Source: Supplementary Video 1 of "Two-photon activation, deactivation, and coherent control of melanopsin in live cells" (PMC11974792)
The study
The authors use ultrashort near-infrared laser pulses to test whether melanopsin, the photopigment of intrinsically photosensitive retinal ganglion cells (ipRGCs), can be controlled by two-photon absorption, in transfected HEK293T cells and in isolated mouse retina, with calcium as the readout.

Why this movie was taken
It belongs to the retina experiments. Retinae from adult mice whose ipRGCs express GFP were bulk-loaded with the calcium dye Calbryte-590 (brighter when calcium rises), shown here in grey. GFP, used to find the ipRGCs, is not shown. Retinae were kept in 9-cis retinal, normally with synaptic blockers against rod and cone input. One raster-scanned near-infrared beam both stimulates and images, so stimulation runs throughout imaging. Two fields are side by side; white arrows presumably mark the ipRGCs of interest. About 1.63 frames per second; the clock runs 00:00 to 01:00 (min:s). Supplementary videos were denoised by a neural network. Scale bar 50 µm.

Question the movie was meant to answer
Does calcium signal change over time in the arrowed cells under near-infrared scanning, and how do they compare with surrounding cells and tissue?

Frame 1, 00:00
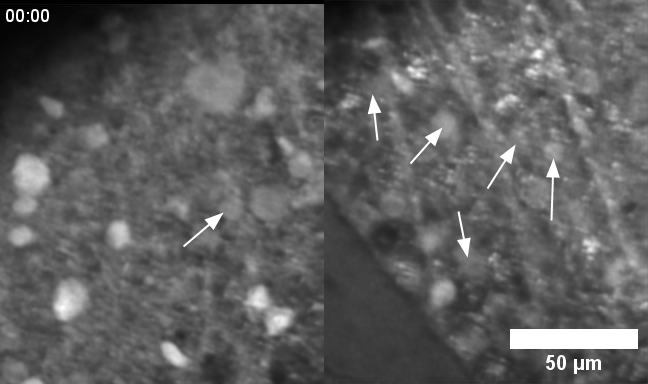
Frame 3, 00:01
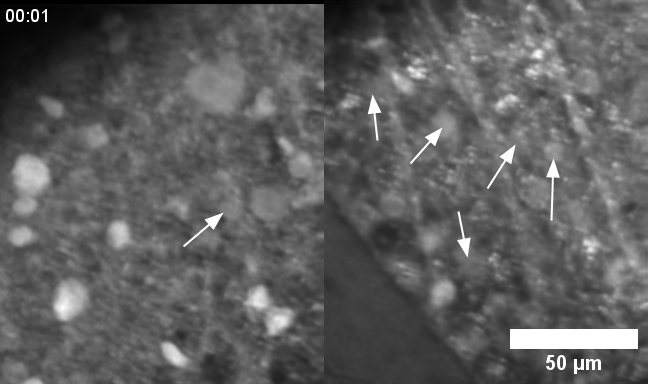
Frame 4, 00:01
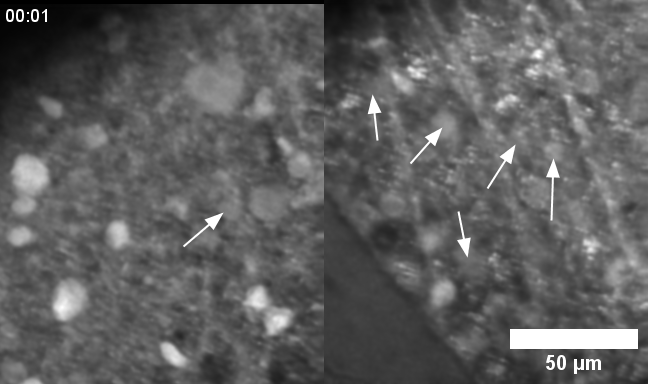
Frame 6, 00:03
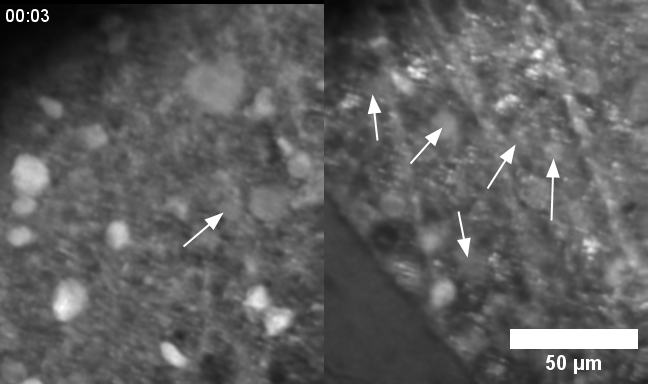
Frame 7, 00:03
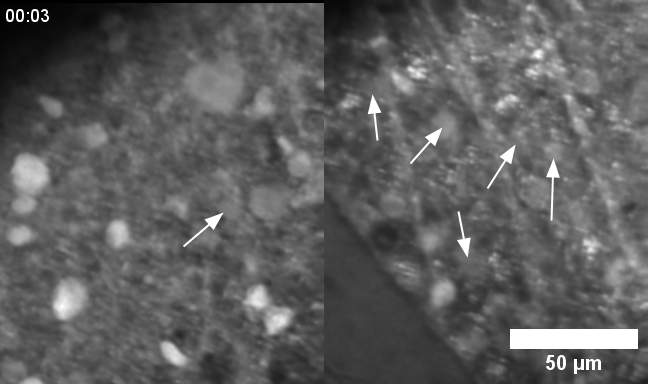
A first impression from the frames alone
Marked cells lose signal selectively from the first scans, slowing to a plateau, with no rising phase. Earlier measurements: five of the six arrowed cells lose about 10-14% by 11 s and the uppermost about 6%, while large bright cells stay within about 1% and neuropil loses 2-3%. The fall slows to a near plateau by about 31 s. If near-infrared scanning drove melanopsin from a dark state, a slow rise would be expected, so the direction is unexpected. Inferred explanations: decay or adaptation of a response begun before filming, depolarization block, bleaching of GFP light leaking into the dye channel, or, more speculatively, the beam converting already active melanopsin to a silent state (photoreversal is known for melanopsin, but is not shown here). The shared early timing in two separate fields points to something tied to the start of scanning.

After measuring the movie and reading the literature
Arrowed retinal cells dim as laser scanning begins
Six of six arrowed retinal cells dim by 9-15% soon after the infrared laser starts scanning while nearly all other spots stay steady; the paper already plots this and reads it as a fading calcium response, a cause this movie cannot test.

What is missing comes first. The movie shows no GFP, and I found no retinal control without dye or melanopsin, or with a dark pause. The cause of the dimming is therefore untested. The second movie is the same recording with remapped brightness, so nothing replicates independently.

The dimming itself is real. Six of six arrowed cells in two fields fall from the first frame, by 9-15% at frames 19-23. Of 175 unmarked spots found automatically, one falls by 9% or more, a moving bright blob, and none by 12%. One further unmarked position, found by scanning every location, falls 9.9%, as much as the weakest arrowed cell; it lies among bright puncta and varies with placement. Losses at the arrows are soma-shaped and drift stays under one pixel.

The 'plateau' is not shared. R3 falls to -26%, and R1 and R4 brighten again late.

The paper already reports this. It describes a brief rise, then a rapid decay absent in neighbours, and names these videos as the source of Fig. 5, which plots five of the six cells. The rise that the first reader missed appears in Supp. Fig. 12 for three of three cells, but is about as large as the noise.

The clock may be compressed about twofold. R4 rises from frame 88 of 100, while its plotted trace, Cell 3, rises near 110 s of 122 s. By eye, R2 and R3 also fit better with doubled time, but early values of L1 and R5 fit the printed clock as well or better. I treat this as likely, not shown.

On cause, I favour a reversible signal, probably calcium falling from an early peak (about 55%). Recovery in two of six cells, large falls in two cells without evident green, and clear falls at 20, 30 and 50 mW in one cell support it. Against it, all three clearly green labelled cells fall and weakly green ones hardly do early on, which leaked GFP bleaching would also give (about 25%). HEK cells at 50 mW rise to a lasting plateau in three of three, the opposite course. Switch-off of already active melanopsin remains possible (about 5%) without direct support.

This is a correctly seen, published result. What is left is small: two unremarked recoveries, a possible clock error and a missing control for GFP leak.

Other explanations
(1) Bleaching of GFP light leaking into the red channel, about 25%. For: scan-locked; all 3 clearly green labelled cells fall (left Cell 1, right Cells 1 and 5), and in Supp. Fig. 15 the 1 green cell falls while 2 greyish ones do not, so the fall largely follows GFP strength. Against: R3 and R4, no evident green, fall most (asterisks and low resolution limit this); 2 of 6 recover. Four weakly green, unarrowed spots located by affine fit (residual up to about 5 px) change -1.1, -2.4, -2.5 and 0.0% early; weak GFP would give little leak, so this is a weak argument.
(2) Near-infrared light switching off melanopsin already active before filming, about 6%. For: the paper claims long-wavelength deactivation in HEK cells. Against: no wavelength test in retina; ordinary decay gives the same curve.
(3) Adaptation or depolarization block: mechanisms within the best explanation, not separable here. Adaptation under steady light is established for ipRGCs (introduction of PMC4467020).
(4) Drift, focus or denoiser, about 5%: sub-pixel drift, compact losses and agreement with plotted traces argue against.
(5) Dye bleaching, dye loss or heating limited to these cells, about 9%: recovery in R1 and R4 argues against dye loss; heating should reach neighbours.

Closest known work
PMC11974792 (opened): the source; same recording, same fall, same selectivity. Left as new: only the unremarked recovery in 2 cells and a possible clock error. Nearest opened outside it: PMC4467020 (passages only): ipRGC spiking and adaptation under visible light; differs in readout and light, no near-infrared fall. PMC3146487 (opened, searched words gave no passage, so judged by title only): a light-evoked calcium rise, opposite direction. Reference 59 of the source (Caval-Holme et al., same dye, visible light, rise then decay) was not found in the open searches and not read; known only through the source.

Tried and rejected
Media-3 as a replicate: it is a brightness remap (frame-51 medians 20->32, 40->64, 100->160, then 140->204, 180->220, spread about 2) with jumps at the same frames. Splices as cause: left-field jumps at frames 3/4, 6/7, 23/24, 26/27, 61/62, 65/66 do not match the fall. R5 late rise: off-centre, dropped. The first version of this report said the greyish right cell gains 3.6%; registered to the figure it is 0.0% early and -6.4% late, so that value depends on disc placement. It also stated the clock error too firmly: by-eye comparison with Fig. 5 is mixed (full report).

